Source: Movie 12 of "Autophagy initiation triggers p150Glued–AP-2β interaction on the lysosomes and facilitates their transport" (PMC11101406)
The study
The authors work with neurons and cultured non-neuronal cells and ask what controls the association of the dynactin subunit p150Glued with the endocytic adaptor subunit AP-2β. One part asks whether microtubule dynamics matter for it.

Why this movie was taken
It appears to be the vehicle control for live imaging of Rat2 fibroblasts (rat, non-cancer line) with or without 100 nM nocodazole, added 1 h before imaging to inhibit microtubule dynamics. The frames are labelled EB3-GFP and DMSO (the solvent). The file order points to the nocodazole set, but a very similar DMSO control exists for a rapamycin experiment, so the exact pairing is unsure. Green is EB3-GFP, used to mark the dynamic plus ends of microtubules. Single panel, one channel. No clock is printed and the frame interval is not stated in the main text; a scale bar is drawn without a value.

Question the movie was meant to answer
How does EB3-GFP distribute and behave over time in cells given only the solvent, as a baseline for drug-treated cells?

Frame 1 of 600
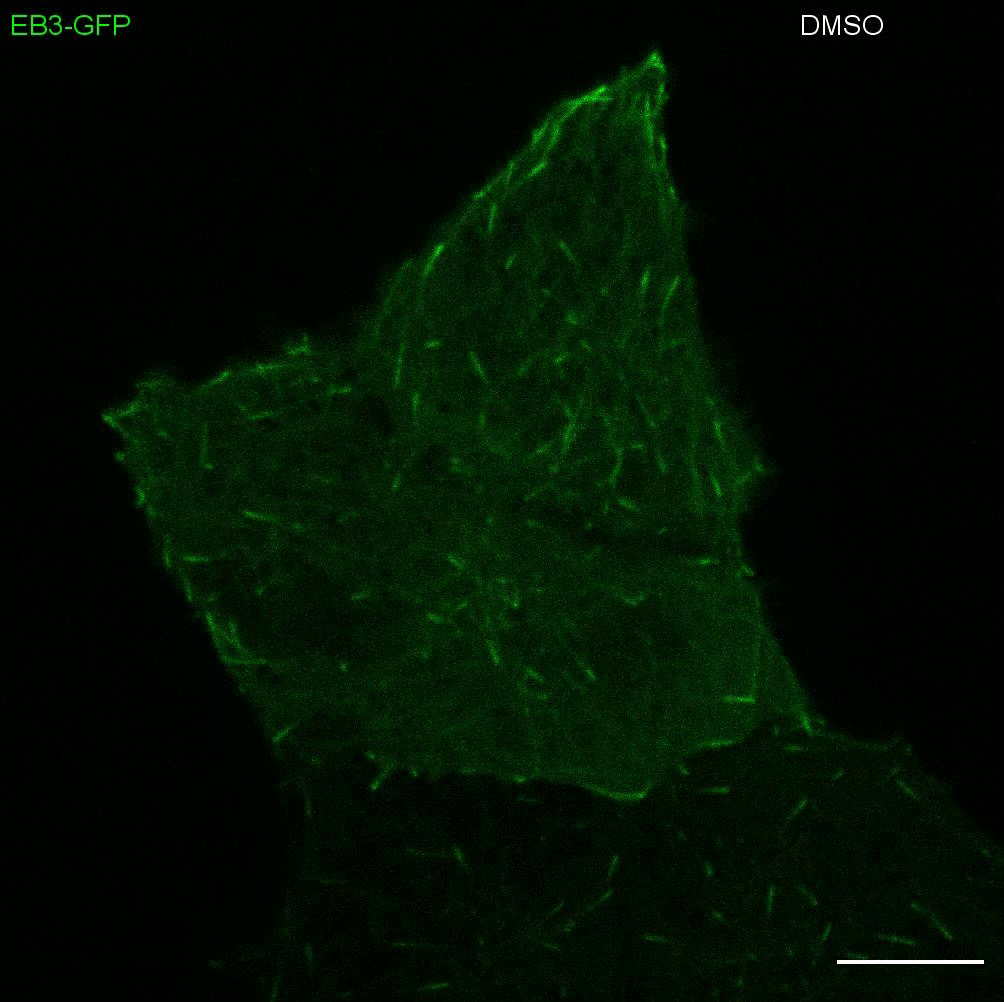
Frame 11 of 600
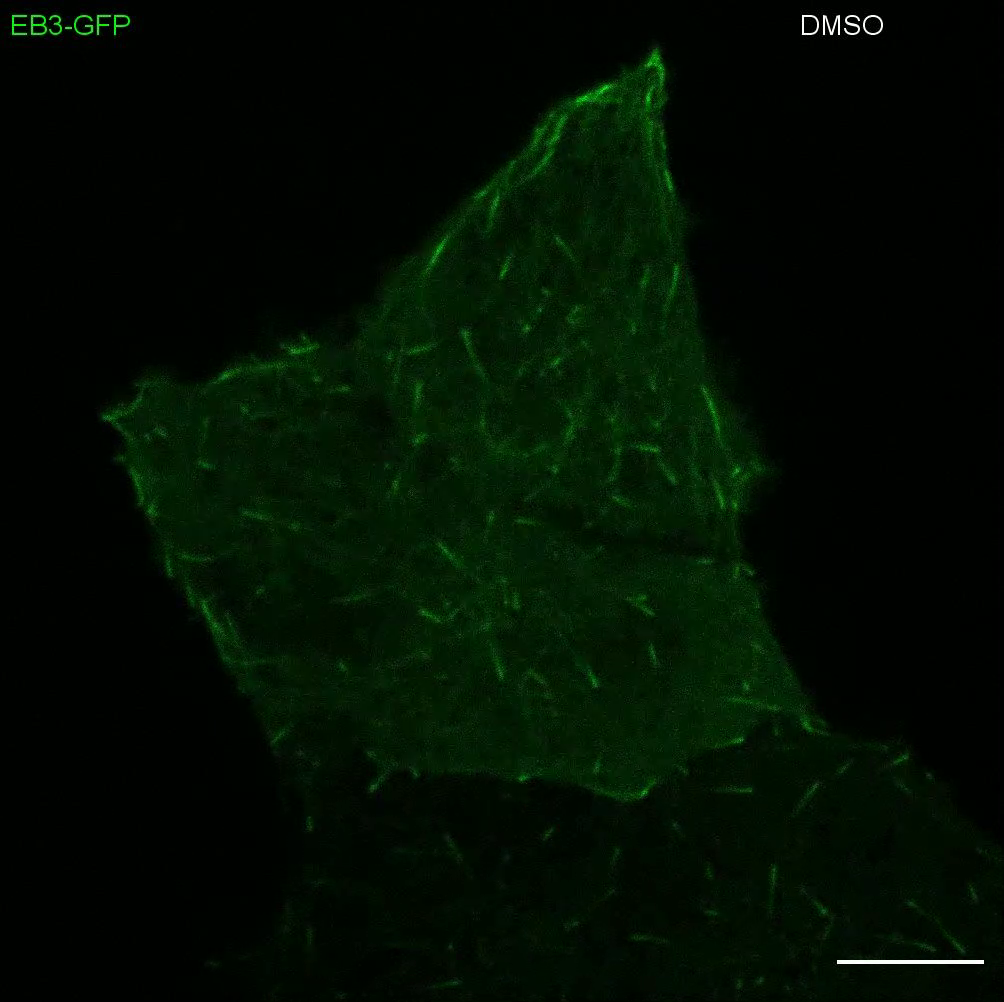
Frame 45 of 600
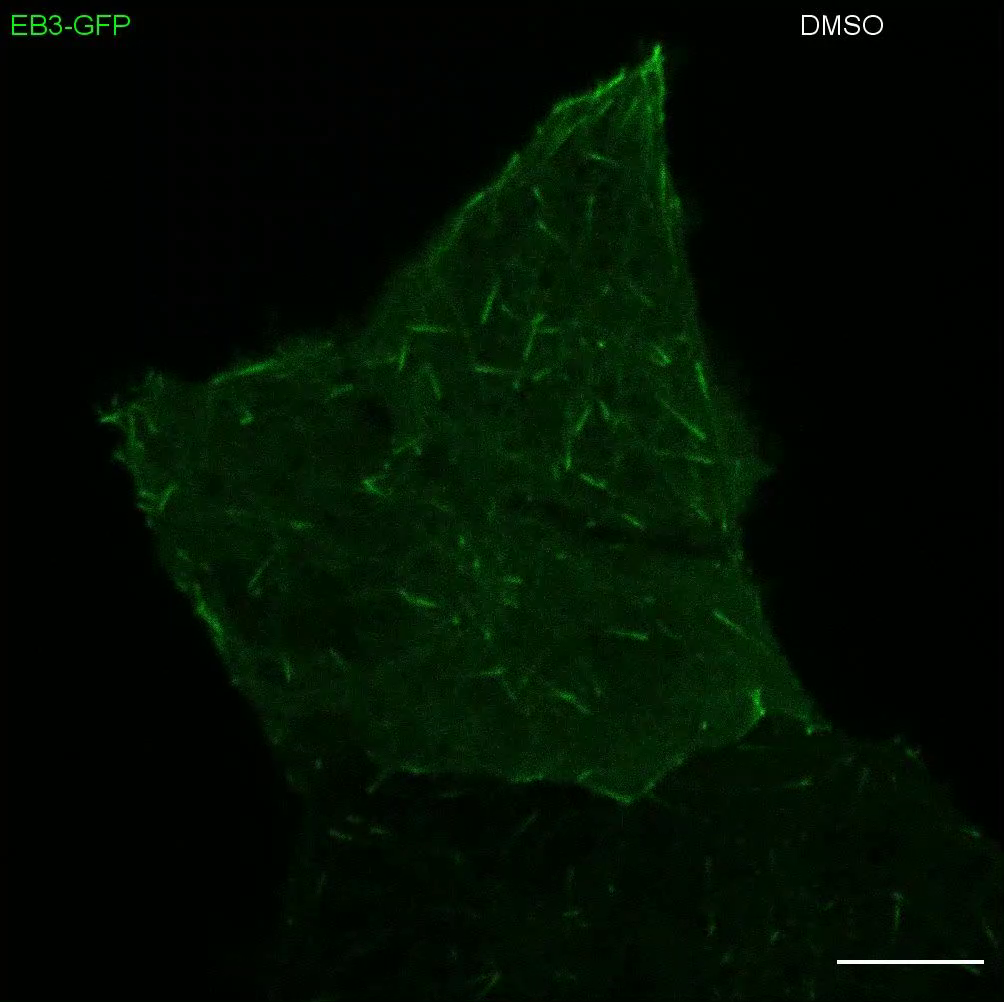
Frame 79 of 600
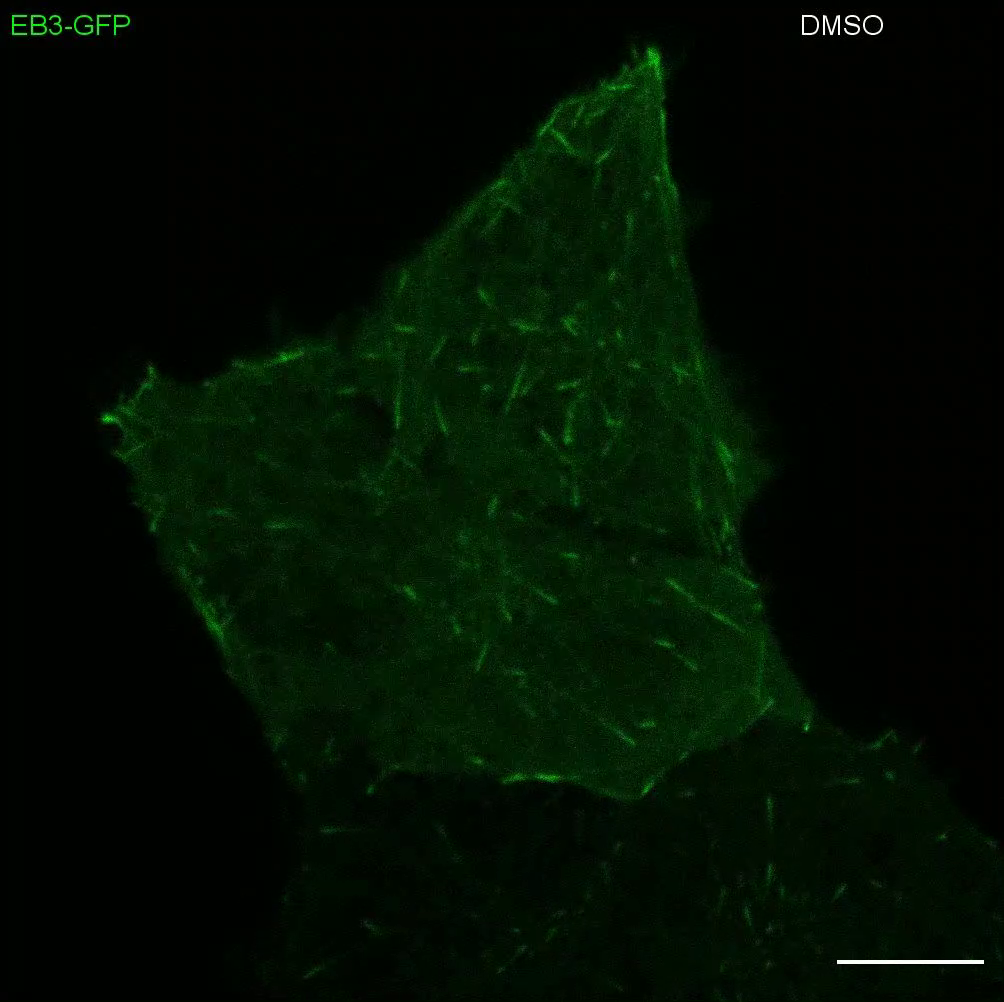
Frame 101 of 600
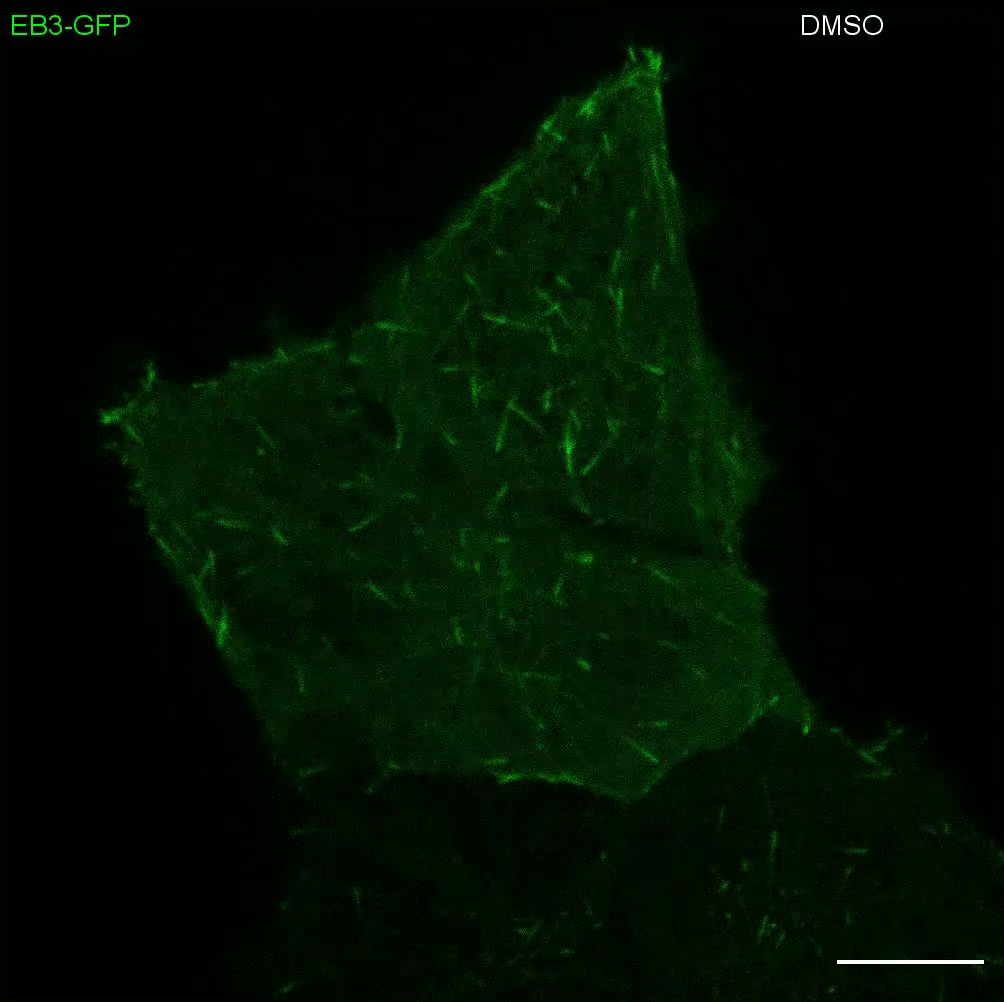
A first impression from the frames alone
Slit and band may be parts of a seam between two closely joined or overlapping cells. The notes treat the protrusion and body as one cell. An EB3-poor slit extends inward from the notch on one side, and an EB3-poor band enters from the concave margin on the other, so together they nearly separate the triangular protrusion from the body. From about frame 274 a curved EB3 line joins the notch to the slit and looks like a cell edge; it is clear at 308-342 and faintly visible at 479-530. Streaks line both structures. Two overlapping cells, sister cells with similar EB3-GFP levels, or a folded single cell would all fit. If there are two cells, the mixed polarity and 'inward' growth in the protrusion need reinterpreting. Diffuse EB3-GFP looks similar on both sides, and the middle of the supposed seam is not clearly continuous, so one cell remains possible.

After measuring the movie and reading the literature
The bright 'cell' is probably two joined cells
In this one movie, what looks like a single fibroblast with a triangular arm is probably two pressed-together cells: each half has its own centre of microtubule growth, and only 2 of 54 growing tips that approached the faint line between the halves went past it.

The first reader suspected that the bright 'cell' with a triangular arm is two cells. What is missing first: no membrane, DNA or bleaching test can be made on this one-channel movie, so whether the two halves share cytoplasm is untested. What can be measured favours two cells, in this one cell group.

The structures are there. An EB3-poor slit runs in from the notch and an EB3-poor band from the opposite margin, and a cell-edge-like curve joins notch and slit. Between them the signal falls only 13-18%, so appearance does not settle it.

Microtubule tips cannot leave their cell (established knowledge), so I counted how many comets approaching the line go past it. Two of 54 did. The same line moved into the triangle was crossed by 30-39% of approaching comets, and moved into the body by 14-40%. Gap closing, line jitter and splitting the movie did not change the result.

Three results limit this. The visible border with the dim neighbour was crossed by 1 of 26, but a visible border in another DMSO movie by 3 of 13, which overlaps the lowest within-cell lines (20-56%). The faint middle, the part that matters most, rests on 0 of 11; a looser count found 2 of 17. Only 14 approaches came from the body side.

The halves also have separate sources of growth, 17 µm apart, and each set of tracks fits the other's centre poorly. A second centre improves the fit by 0.13, against 0.02-0.03 in two single cells and 0.19 in one known pair. Triangle comets below their centre mostly run down toward the seam (76 of 95, 8 the other way), so the 'inward' growth in the arm fits outward growth from that half's own centre. A nucleus-like void lies on each side, but the body has another dark area, so this is weak.

I put two touching cells at about 80%. Overlap, sisterhood and centrosomes are inferred. One cell with two nuclei (9%) or a fold (7%) remains possible.

The paper prints this same cell in Fig. S6D as the representative EB3-GFP DMSO example, with notch, slit and band visible, and the parts I read do not discuss a border. It plots tracks per area and mean run length, so a miscounted pair would hardly touch its conclusion (inference). The nearest paper opened, a review of contact inhibition, already describes overlapping lamellae and changed microtubule dynamics at contacts. What is left as new is a re-reading of one image, of ordinary biology. A membrane or DNA stain would decide it.

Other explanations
(a) One cell with two nuclei and two organising centres (about 9%). For: explains two arrays, voids and equal brightness. Against: open cytoplasm should let comets through the middle; 0/11 did (2/17 by the looser count), so moderate evidence only.
(b) Two sister cells still joined by a narrow bridge (about 10%, inside the 80%). For: similar brightness, paired voids. Against: no bridge seen; not excluded.
(c) One folded or grooved cell (about 7%). For: slit and band look like grooves, where comets may leave focus. Against: second radial centre unexplained; the shallow middle is also barely crossed.
(d) One cell with a non-centrosomal second comet source (about 2%). For: such sources are reported in 3T3 cells (PMC6698575). Against: does not explain few crossings.
(e) Tracking, compression or focus artefact (about 2%). For: fading of the band and late voids suggest a focus change. Against: result survives gap closing, jitter and time splitting; no duplicated frames.

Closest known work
PMC4761371 (passages opened), nearest: review of contact inhibition; colliding lamellae overlap at first contact, and microtubule growth, shrinkage and catastrophe rise at the contact. Same: microtubule behaviour changes at cell contacts. Differs: no use of comet crossing to find a hidden border. PMC6698575 (passages opened): EB3 comets in 3T3 fibroblasts, with non-centrosomal and inward-growing ends and alternative sources. Same: mixed directions in fibroblasts; differs: cells plated so as not to touch. PMC11101406 (source, opened): same movie as a representative cell; border not discussed in what I read. PMC3511552 (not opened; abstract only): colour display of plus-end direction. Six searches (29-31, 34-36), matching titles and abstracts, found nothing closer. Left as new: only the re-reading of this one image.

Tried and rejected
First crossing count ignored approach direction and fell gradually into the body (e.g. low also at +40 and +60 px), so it did not isolate the seam; replaced by the approach-based count. Its six flagged crossings were viewed: several graze or turn along the line, but two lie in the middle gap and are reported as evidence against. Brightness on the two sides cannot test continuity, because thickness and focus change. The first tracker gave fewer, shorter tracks and was dropped for a check.

